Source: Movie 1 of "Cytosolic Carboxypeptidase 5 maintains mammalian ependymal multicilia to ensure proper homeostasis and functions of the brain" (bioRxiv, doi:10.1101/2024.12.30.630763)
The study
Ependymal cells line the brain ventricles and carry bundles of motile cilia (multicilia) on their surface. The authors make mice with mutations in Agbl5, the gene for CCP5, which removes glutamate side-chains from proteins such as the tubulin of cilia, and compare their ependymal cells with those of wild-type mice.

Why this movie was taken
It is the wild-type reference for high-speed imaging of cilia at postnatal day 45 (label "WT P45"). The tissue is a live, freshly dissected whole-mount of the lateral ventricle, kept at 37 °C. Cilia are labelled with SiR-tubulin, a fluorescent dye that binds microtubules, shown in white on a dark background. Single panel, spinning-disk microscope, 100 frames per second (5 ms exposure). The printed clock runs from 0 to 490 msec over 50 frames. Scale bar 10 µm.

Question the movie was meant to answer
How, if at all, do the cilia move in this tissue, and how do speed and direction of movement compare within a bundle and between bundles?

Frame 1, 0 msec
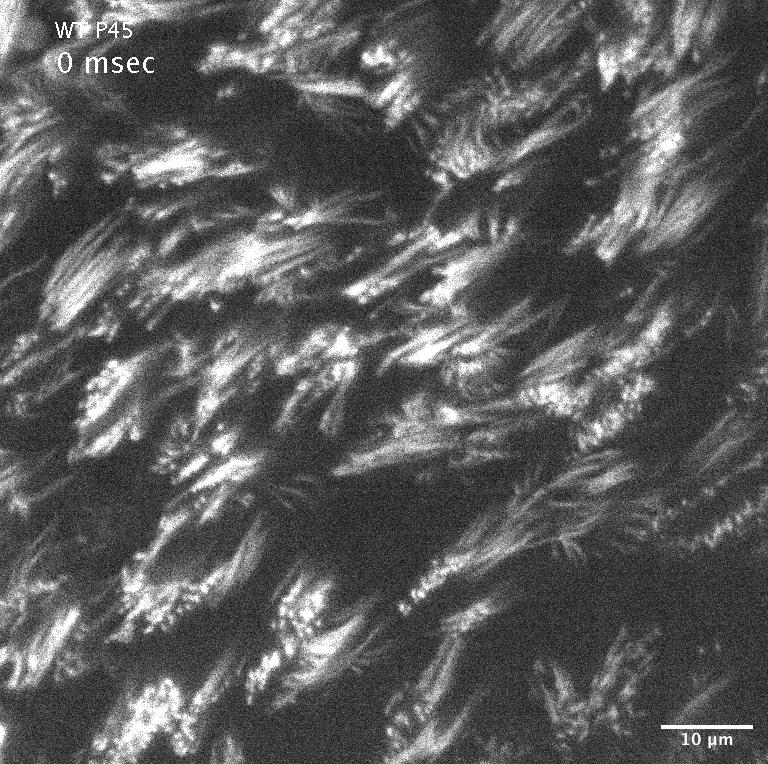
Ependymal cells form the ventricle's lining, and each carries a tuft of motile cilia on its apical surface, facing the cerebrospinal fluid. In motile cilia generally, dynein motors slide the axoneme's microtubule doublets to bend the shaft. A fast effective stroke and a slower recovery stroke push fluid one way, provided that basal bodies are aligned within each cell and between neighbours. Glutamate side-chains on axonemal tubulin can tune dynein activity. CCP5 trims these chains, so this wild-type tissue sets the reference for beating with the enzyme intact; SiR-tubulin shows the microtubules, not their glutamylation.

At P45 the lining is densely multiciliated: many separate tufts stand among dark gaps that are probably cilium-free apical membrane. Within a tuft, shafts run nearly parallel, and many tufts lie along a similar oblique axis, consistent with shared planar polarity, though some fan out or lean differently. Bright dots clustered or lined up at one end of several tufts are probably ciliary bases, or shafts seen end-on. The 5 ms exposure catches each cilium at one posture, so differing leans could reflect beat phase, fixed orientation or tissue tilt. Whether the cilia are beating, how fast and in which direction cannot be judged yet.

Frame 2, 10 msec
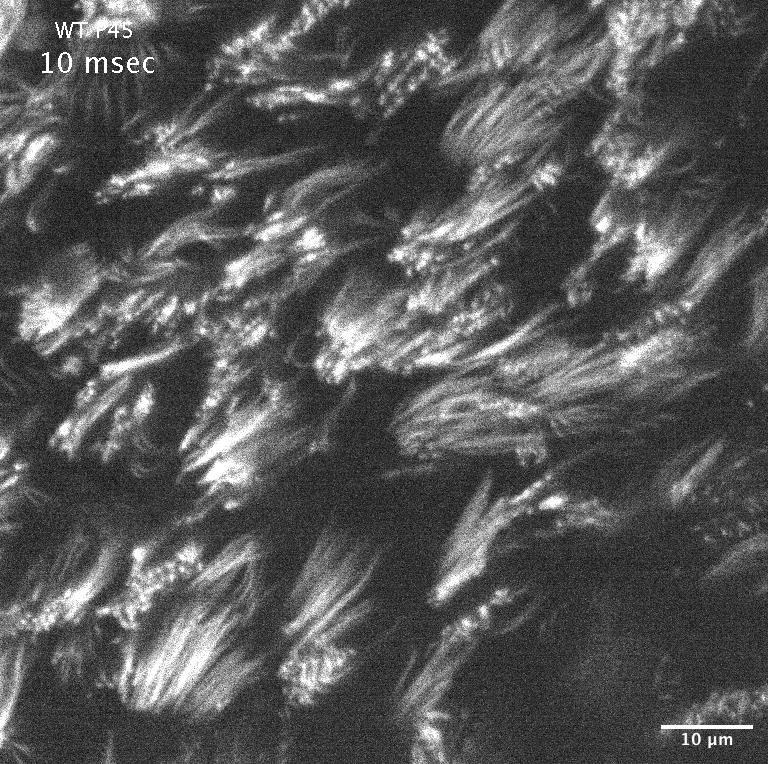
The ependymal cilia are beating: within one 10 ms step, nearly every tuft takes up a new posture. Neighbouring tufts change differently, with some extending and others shortening or fanning out, so tissue drift or a focus shift alone cannot explain it. Active dynein-driven bending probably does, since Brownian motion would hardly move whole bundles together this far.

In the lower left, a dark gap and the dotted cluster below it give way to a broad sheet of long, parallel shafts, while the long fan right of centre is replaced by a shorter, compact bundle and dots. This swapping suggests many dots are upright shafts cut across by the focal plane, rather than bases as I first suggested; likewise, some dark gaps are space that cilia sweep through, not bare membrane.

Within tufts, shafts stay roughly parallel, consistent with coordinated bending. Neighbours seem to be at different phases. Two frames this far apart in posture cannot give stroke direction or frequency.

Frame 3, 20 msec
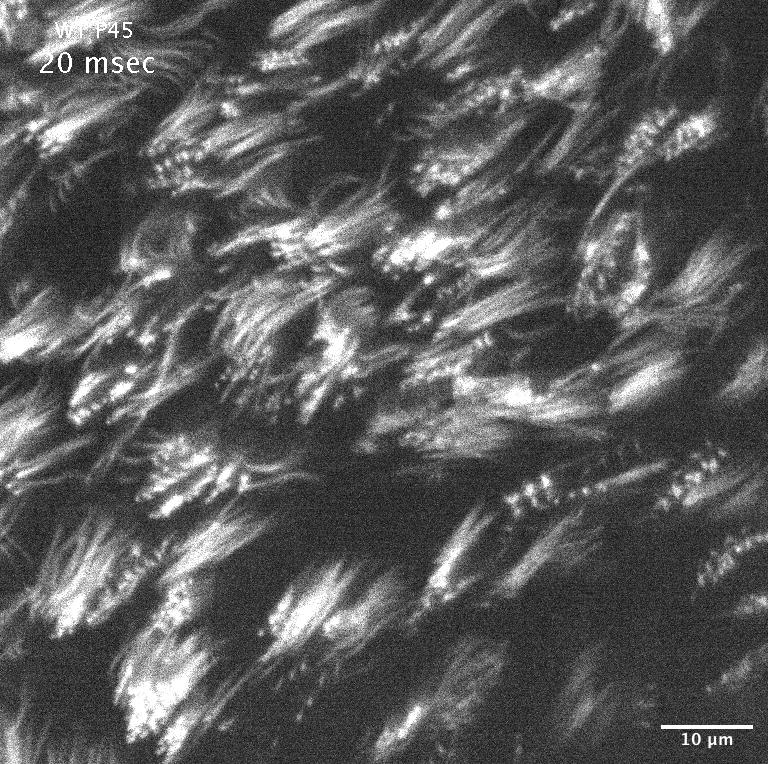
The ependymal cilia keep beating, and most tufts have again moved to a new posture within 10 ms, so this step is probably a sizeable part of a stroke. In the lower left, the tuft seen as a dotted band now shows long, nearly parallel shafts beside it, while the sheet of long shafts below has become compact and bright. Just above, a tuft of long oblique shafts becomes rows of short, thick segments. These opposite changes support dots and short segments being steep cilia crossing the focal plane, although overlapping neighbours make exact matching uncertain.

That last tuft also carries a few long, curved shafts, so its cilia are not all in one posture; this qualifies my earlier emphasis on uniform bending. Small phase lags between dynein-driven cilia could explain it. Extended shafts across the field still favour the same oblique axis, consistent with a shared beat plane. Which way the effective stroke runs, and the beat frequency, remain unresolved.

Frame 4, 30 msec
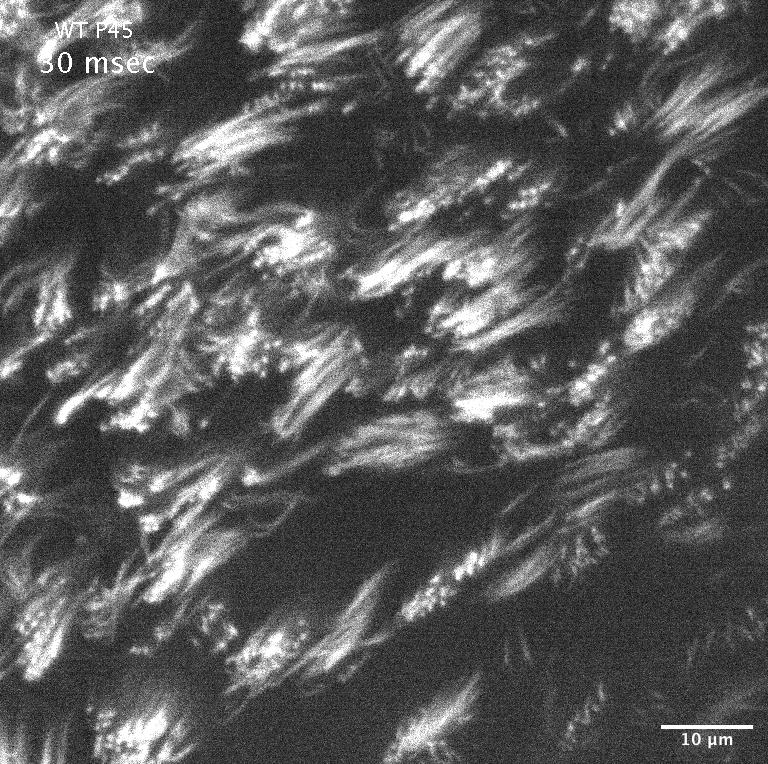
The ependymal cilia keep beating without a pause: in a third successive 10 ms step, most tufts again change posture. In the lower left, the tuft of short, thick segments now shows longer oblique shafts with bright, blunt ends, so its cilia probably lie flatter in the focal plane. The fan of long shafts below and to its left has given way to a compact, partly dotted cluster. These opposite changes show that neighbouring tufts are still at different beat phases.

Beside the first tuft, a few thin shafts curve into a loop, away from their straight neighbours. Such strong bending would fit a recovery stroke, when dynein-driven sliding folds the shaft close to the surface, but a single posture cannot prove that.

Mouse ependymal cilia in other studies beat at roughly tens of hertz, so each cycle may be sampled only a few times here. Stroke direction and frequency still cannot be assigned, although extended shafts largely keep the shared oblique axis.

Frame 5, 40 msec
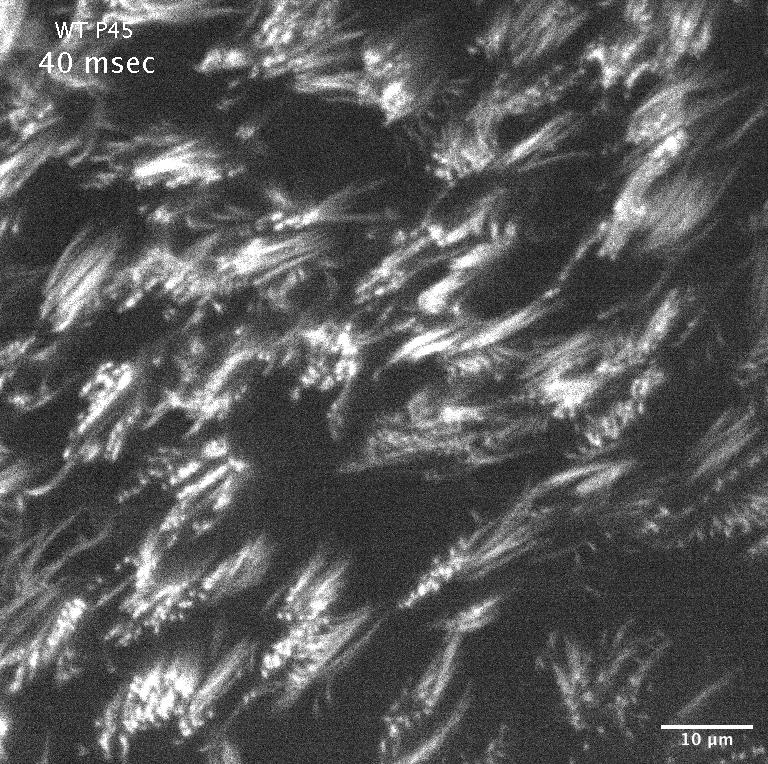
The ependymal cilia have probably just completed one beat: over most of the lining the tufts at 40 msec take up nearly the postures they had at 0 msec, while the steps between looked quite different. One cycle therefore takes roughly 40 ms, near 25 Hz, although one return gives only a first estimate.

Adjacent tufts again change posture in opposite ways within the last 10 ms. Near the centre, a tuft of long parallel shafts becomes a compact cluster of dots, while the bright cluster above and to its left opens into long oblique shafts. This is expected if dynein-driven bending tips one group steeply through the focal plane as its neighbour lies flatter, so these tufts are probably out of phase.

Below and right of centre, a row of dots holds nearly the same place at 30 and 40 msec, and was there at 0 msec, but long shafts replaced it at 10 and 20 msec. It therefore comes and goes with the beat, which fits upright shafts crossing the focal plane better than fixed ciliary bases.

At the lower right, thin cilia splay in a V, as they did at 0 msec, so the V is probably a regular beat posture of that tuft. Stroke direction remains unresolved.

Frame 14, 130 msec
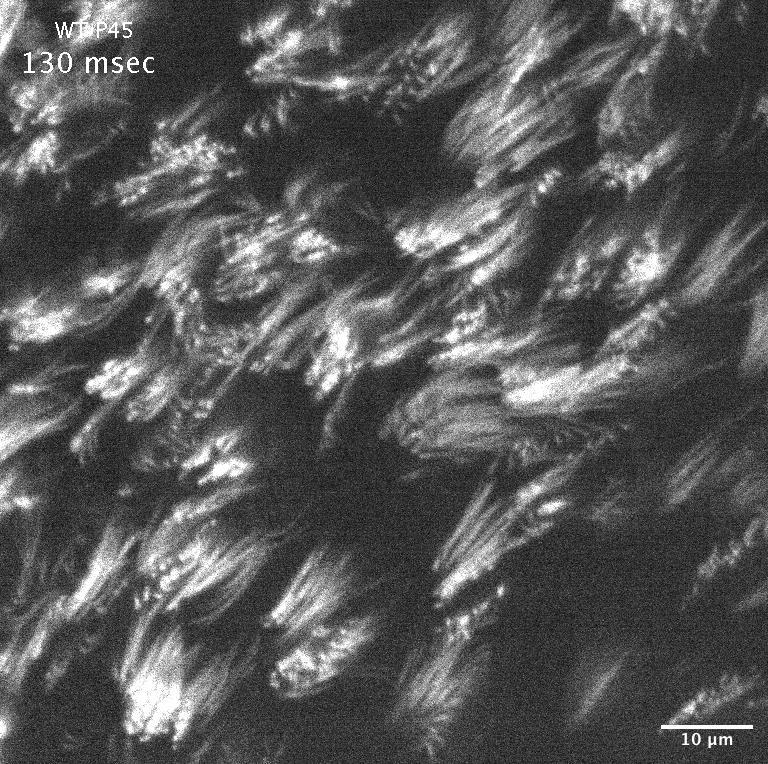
The ependymal cilia keep up a sustained rhythmic beat, with no tuft stalled or lining rearranged over this 90 ms. Many tufts, including the large fans right of centre, return to nearly the same posture about every 40 ms, or roughly 25 Hz. Slower mouse lateral-ventricle cilia in another study likewise beat below 30 Hz (PMC5651853). The interval is therefore about two and a quarter cycles, so the different postures at 130 msec mainly reflect beat phase.

The beat is not one shared clock. The bright tuft at the lower left repeats its cycle of long sheet, compact bundle and dots about every 35 ms, whereas a group higher on the left takes about 43 ms, so their relative phase has already slipped. Each cell, or small group of cells, probably sets its own rhythm, with only loose fluid coupling to others, though 10 ms sampling makes single periods approximate.

The lower-right V also recurs, at 80 and again at 120 msec, which supports its being a regular beat posture. Extended shafts keep the shared oblique axis, but effective-stroke direction is still unresolved.

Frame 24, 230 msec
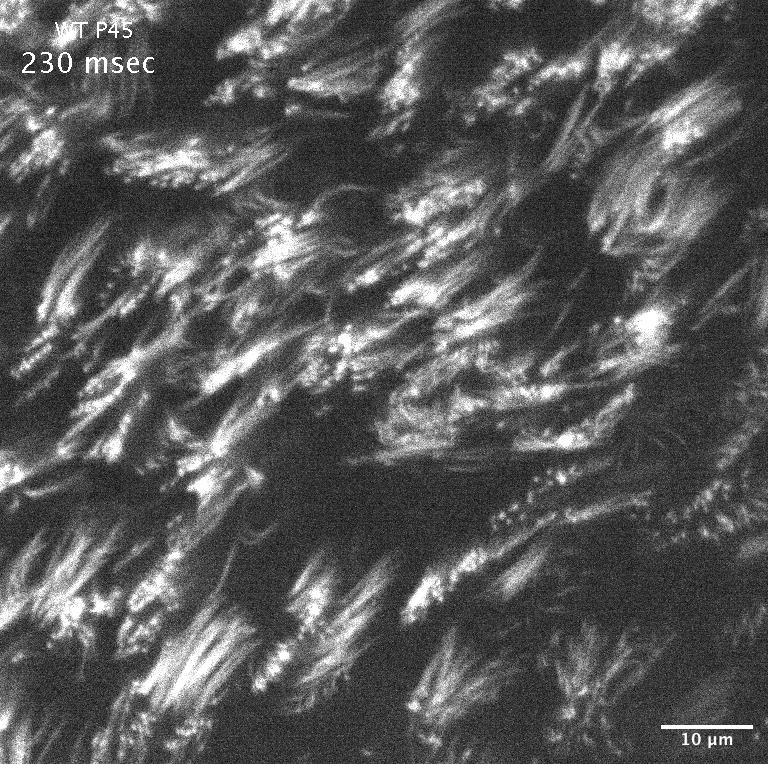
The ependymal cilia are sustaining their beat, and the lining shows no stalled tuft or lasting change over this 100 ms. Many tufts, including the large fan at the upper right and the splayed pair at the lower right, still regain nearly the same posture about every 40 ms. The interval is therefore roughly two and a half cycles, which explains why this frame looks so unlike the last: most tufts are near opposite beat phases.

The rates remain slightly different from place to place. The bright lower-left tuft passes from long shafts through a broad sheet, compact bundle and dots, then back to long shafts, in about 38 ms, while the group higher on the left still needs about 44 ms. Over these 100 ms the faster tuft gains roughly a third of a cycle on the slower group, so fluid coupling between them is too weak to hold them together.

Extended shafts keep the shared oblique axis. With about four samples per cycle, effective-stroke direction remains unresolved.

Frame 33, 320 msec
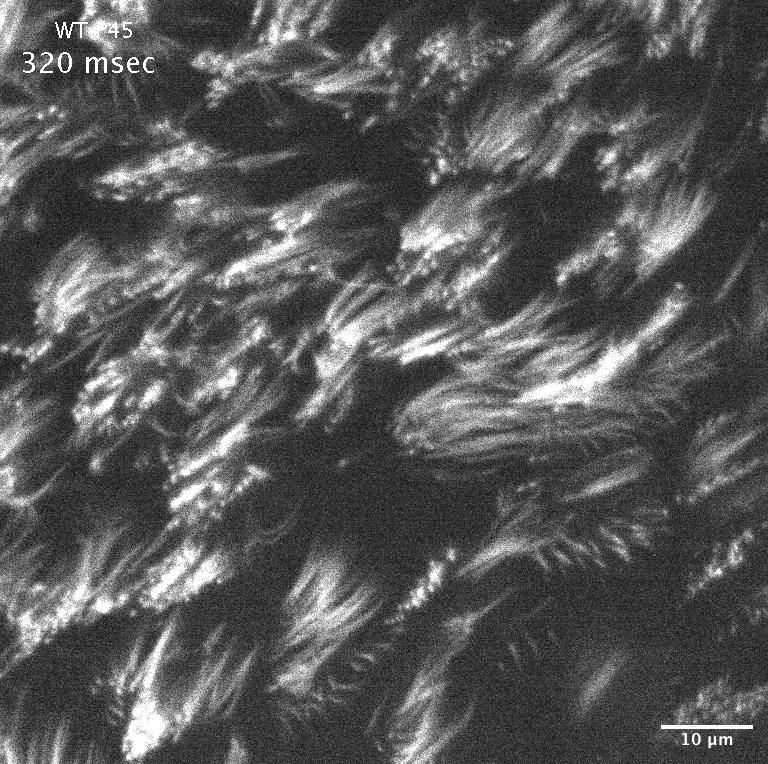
The ependymal cilia keep beating at an essentially unchanged rhythm, with no tuft stalled or reoriented over these 90 ms. Most tufts still regain nearly the same posture about every 40 ms, so this interval is about two and a quarter cycles at roughly 25 Hz. The broad sheet right of centre at 320 msec, seen as a tangled mesh at 230, is therefore another phase of the same beat.

Some tufts keep their order: the lower-left tuft lies as long shafts when that sheet is a mesh, and this pairing recurs two cycles later. Two cycles are too few to show that such tufts are locked, because rates differing by only a few per cent would hardly separate in that time. The slower group higher on the left does separate, falling a further 0.4 cycle or so behind the lower-left tuft. The lining therefore holds similar rhythms, not one shared frequency. The fan at lower centre also returns broader, so bending may vary slightly between cycles.

Thin, strongly curved cilia beside the left-hand tufts appear at several phases, so their bend alone no longer points to a recovery stroke. Effective-stroke direction remains unresolved.

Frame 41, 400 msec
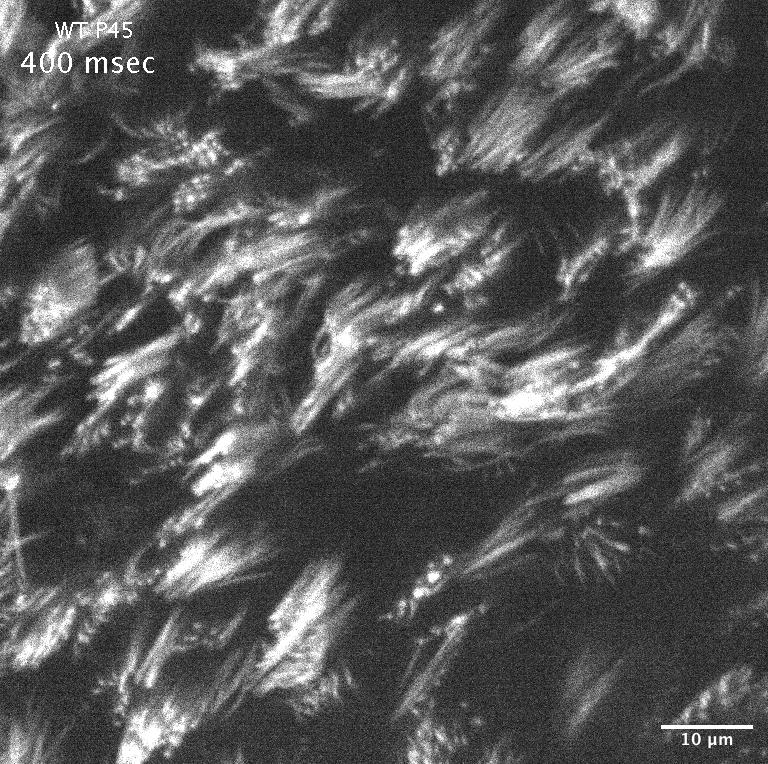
The ependymal cilia are still beating steadily, and because these 80 ms cover about two cycles near 25 Hz, many tufts come back to almost the posture they held before. The fan at the upper right, the bright cluster to its left and the long rod-like bundle right of centre all reappear in place, so the cells keep both their orientation and a stable rhythm.

The return is not exact. The sheet below that bundle was smooth and rounded at 320 msec and is now frayed, a change that built up over the two cycles. Its period is therefore probably a little shorter than 40 ms. Some left-hand tufts differ more, passing from dots to longer shafts, as expected where the slower group, at about 44 ms per beat, has completed only some 1.8 cycles. Small differences in rate, adding up beat by beat, thus explain most of the mismatch.

At the lower right, a row of short, hooked cilia returns as a radiating splay. A small phase shift could do this, as could imperfect coordination within that tuft. Effective-stroke direction remains unresolved.

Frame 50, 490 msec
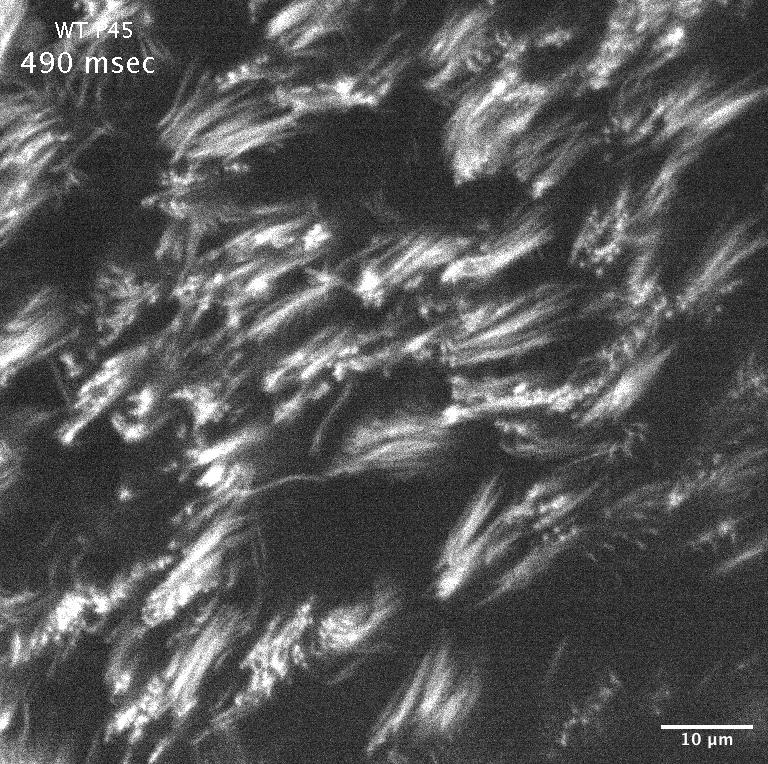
The ependymal cilia finish the recording still beating, with no tuft stalled, slowed or turned. These 90 ms span about two and a quarter cycles near 25 Hz, so the tufts are again caught at a different phase. At the lower left, a splayed fan is now a compact oblique bundle, while the frayed sheet near the centre is a smaller, smooth one.

Over the final 40 ms most tufts regain their posture, but those at the left centre do so least well, because they beat more slowly. Since the start, the lower-left tuft has gained about two whole cycles on that slower group, some 20 µm away, and nearly half a cycle on the central sheet. Phase offsets between tufts are therefore not fixed, and any fluid coupling across these distances must be weak.

Individual cilia repeat less exactly. A thin shaft now strays from the lower-left group toward the central sheet, away from its bundled neighbours, and probably reflects looser coordination at a tuft's edge.

Extended shafts keep their common oblique axis, consistent with aligned basal bodies. Four samples per cycle still cannot separate effective from recovery stroke, so net flow direction stays unresolved.

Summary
Ependymal cells of the ventricle lining carry tufts of motile cilia. In motile cilia generally, dynein-driven sliding of microtubule doublets bends the shaft, and aligned basal bodies let many cells push cerebrospinal fluid one way. SiR-tubulin shows these microtubules, but not their glutamylation. Nearly every tuft changed posture at each 10 ms step, and at 40 msec most were back where they were at 0 msec. Beating continued to 490 msec with no stall or lasting reorientation: under 1% of the ciliated area stayed bright in every frame. Across the field the beat is near 25.5 Hz, or about 39 ms per cycle, and extended shafts kept a broadly shared oblique axis.

Rates are similar, not identical. About four fifths of coherent patches beat within 1 Hz of 25.5 Hz, but the lower-left tuft runs near 27 Hz and a group at the left centre near 22.7 Hz. Each patch largely keeps its rate from the first to the second half of the movie. The lower-left tuft therefore gains about two cycles on the slow group in half a second, so phase offsets are not fixed and any long-range fluid coupling is weak.

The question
The movie answers it partly. The cilia clearly beat, at about 23–28 Hz. Within tufts, most shafts bend together along similar axes, but strays and mixed postures occur (20, 320 and 490 msec). Between tufts, frequencies are close, phases differ and drift, and axes are broadly aligned with local differences. Tip speed was not measured, because shafts leave the focal plane and cannot be followed between frames. Brightness sweeps across tufts about equally often in both senses, and some four samples per cycle do not separate effective from recovery stroke, so the shared axis does not by itself establish a shared stroke or flow direction. This movie alone shows nothing about CCP5's effect.

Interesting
First, the lining may be divided into small domains of slightly different beat rate. Two slow tufts about 9 µm apart at the left centre keep a nearly constant offset from each other, while both slip steadily against the lower-left tuft. Zebrafish nose and brain linings show similar frequency patches, with synchrony only local (PMC9940908). I am confident of the rate difference, less sure that each domain is one cell or a coupled group. Longer, faster imaging with cell borders marked, in normal and more viscous medium, could test it.

Second, rows of dots are probably upright shafts cut by the focal plane, not fixed ciliary bases. A row below and right of centre is present at 0, 30 and 40 msec but replaced by long shafts at 10 and 20, and the row at the lower right edge lies about 3 µm away at 20 msec from where it was at 0. Confidence is moderate; a basal-body marker with z-stacks would decide.

Third, tufts along the bottom left lie more steeply (about 50° to the horizontal) than shafts near the centre and upper left (about 30°). The beat axis may turn gradually across the lining, although tissue curvature could mimic this. Confidence in the turn is moderate, in its cause low; basal-foot orientation and bead-flow maps in the same tissue would test it.

